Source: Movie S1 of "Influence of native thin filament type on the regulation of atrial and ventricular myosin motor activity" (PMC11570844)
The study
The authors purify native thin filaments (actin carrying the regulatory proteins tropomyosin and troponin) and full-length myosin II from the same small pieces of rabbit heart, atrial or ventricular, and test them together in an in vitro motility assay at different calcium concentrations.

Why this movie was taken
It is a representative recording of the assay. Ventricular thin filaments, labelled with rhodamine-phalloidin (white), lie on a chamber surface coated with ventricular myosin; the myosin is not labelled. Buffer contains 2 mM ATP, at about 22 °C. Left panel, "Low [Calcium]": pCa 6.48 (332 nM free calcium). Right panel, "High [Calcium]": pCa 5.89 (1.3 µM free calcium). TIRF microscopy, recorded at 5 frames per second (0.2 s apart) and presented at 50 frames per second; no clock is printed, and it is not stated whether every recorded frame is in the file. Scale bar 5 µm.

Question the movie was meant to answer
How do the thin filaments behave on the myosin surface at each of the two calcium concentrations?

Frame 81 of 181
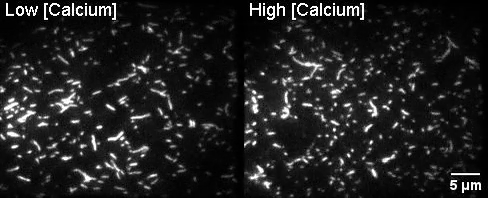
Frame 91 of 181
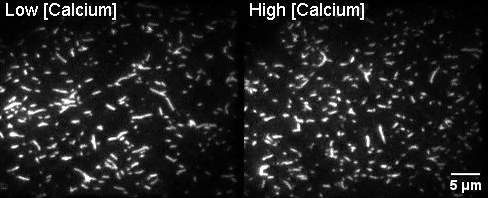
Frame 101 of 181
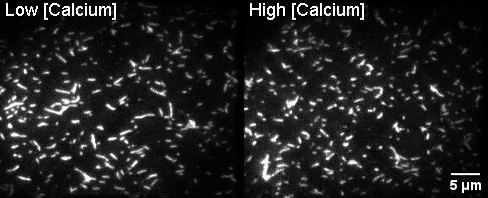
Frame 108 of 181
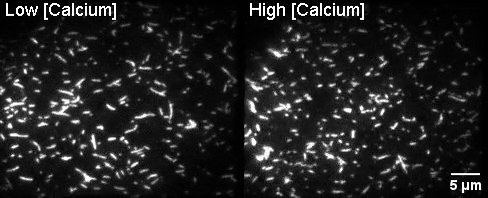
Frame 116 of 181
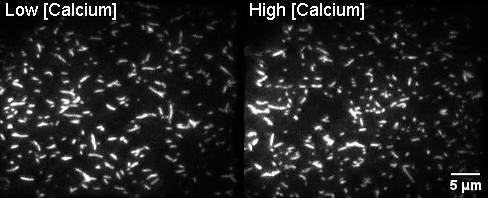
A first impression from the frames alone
One thin filament slides for tens of seconds at inhibiting calcium while the filaments it passes stay put. Frames: a single rod travels about 20 µm (inferred ~30 s, averaging ~0.65 µm/s) past and through filaments that do not move, at the same calcium, ATP and myosin surface. Some stretches approach high-calcium speed. Knowledge: bound myosin and calcium activate regulated thin filaments cooperatively, so activity can be patchy. Inference: at this calcium, activation looks more like an on/off property of each filament than a uniform slowing. Either one filament holds a self-sustained active state for its whole run, or it has lost some troponin or tropomyosin. A population mean speed would hide this split.

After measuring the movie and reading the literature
Few heart filaments slide while most rest
At low calcium one unusually long heart thin filament slides about 18 µm past filaments that stay put, but dozens of other runs of varied speed, some with pauses and restarts, occur in the same field, and the paper records similar speeds with almost no calcium.

The observation is right. At low calcium one rod covers 18 µm between frames 81 and 166 at a mean 0.66 µm/s, crossing filaments that do not move; its kymograph is one unbroken band and the field does not drift. Seconds depend on an inferred clock of 1/3 s per file frame.

The reading is only partly supported, and the decisive tests cannot be run here: there is no label on troponin or tropomyosin and no calcium-free movie.

The rod is not alone. There are 39 track segments of at least 3 µm. Their speeds form one broad distribution, median 0.24 µm/s, without a second peak. Fifteen of 39 both rest and slide for at least 3 s; 22 of 39 show no such rest, so switching is seen in a minority and a fixed state is not excluded for the others. Long runs are no commoner than one shared stopping rate predicts: 2.1 bouts of 25 s or more expected, 2 of 188 seen. Against this, most resting tracks never moved (75 of 86).

What sets the rod apart is length, about 3.2 µm, when 0.5% of objects reach 3 µm. Filaments of 1.6 µm or more move more often, 66 of 339 object-windows against 45 of 528, but one of three snapshots shows no difference, and length does not predict speed.

The paper itself bears on the cause. Tracked speed is about the same at pCa 7.57 as at 6.48, near 0.5 µm/s (Fig 4B, Fig S5). So such runs persist with almost no calcium, and this condition lies on the low plateau. That weakens calcium-driven activation and strengthens partial loss of regulatory proteins, which the authors discuss. The rod's speed also lies within the bare-actin scatter (Fig S4), so speed cannot rule that out. I still slightly favour (about 50%) intermittent residual activity of regulated filaments, sustained by bound myosin and helped by length, with loss of regulators at about 27%. Both are inference.

The paper reports fewer, slower moving filaments at low calcium, tracks only smoothly moving ones, and argues against an on-off switch. That movers and resters coexist, and that fraction moving and speed should be separated, is standard practice (nearest paper PMC4909753; also). Run and stop times by length are known for smooth muscle. What remains is a one-field description.

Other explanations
1. Runners have lost some troponin or tropomyosin (about 27%, raised after seeing Figs S4-S5). For: thin filaments still run at about 0.5 µm/s, single values about 0.2-1.1, at 27 nM calcium (Fig S5), which is close to the pCa 9 test the first reader asked for; bare actin on this myosin averages 0.86 µm/s with single values from about 0.4 to 1.4 (Fig S4A), so the runner's 0.66 lies inside that range; the authors report regulation fading over days and possible bare sites, and say longer filaments may be end-to-end fusions. Against: the floor speed is below bare actin, and the runner's speed falls from 0.73 to 0.41 without any known change in composition. Partial loss is not excluded.

2. Resting filaments are held by damaged myosin heads and runners are free (about 13% as main cause; may contribute to any). For: many never move. Against: 57% move at high calcium against 13%, though on another field.

3. Fixed runner and rester classes, maintained by activation alone (about 8%). For: 22 of 39 segments without a rest; memory over 5 s. Against: 15 of 39 switch, no second speed peak, no excess of long bouts.

4. Drift, splicing or hand-over (about 2%): no drift, unbroken kymograph.

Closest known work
Nearest: PMC4909753 (opened, passages): fraction of filaments moving and speed of moving filaments measured separately against calcium for cardiac thin filaments. Same: movers and resters coexist. Differs: no single-filament histories.
PMC5805719 (opened, passages): native mouse cardiac thin filaments on ventricular myosin, percentage moving and velocity. Same preparation type; no trajectories in the passages read.
PMC3812040 (opened, passages): motile fraction, run time and stop time resolved by actin length. Same: start-stop sliding and length. Differs: smooth muscle myosin, no troponin or calcium titration.
PMC4303648 and PMC8476120 (opened, passages): transient active clusters of myosin on single thin filaments at sub-maximal calcium. Differs: suspended filaments, low ATP, no sliding.
PMC5431769 and PMC4633106 (opened, passages): local coupling models of calcium-dependent motility.
Left as new: only a one-field description of rest-and-run and a length trend for native cardiac thin filaments at low calcium.

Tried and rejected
Two-class speed histogram: no second peak. Exceptional run length: first version of the null ignored observation limits and predicted about 10 long bouts; corrected, 2.1 predicted and 2 seen. My first argument that the runner is too slow to be unregulated: withdrawn, its speed lies within the bare-actin scatter. My first description of pCa 6.48 as on the rising part of the curve: withdrawn, it sits on the low plateau. First tracker lost long movers; static subtraction recovers them but can hide long rests. Length against speed: not significant. Drift excluded. Searches for start-stop sliding or length dependence of calcium-regulated thin filaments: no direct match.

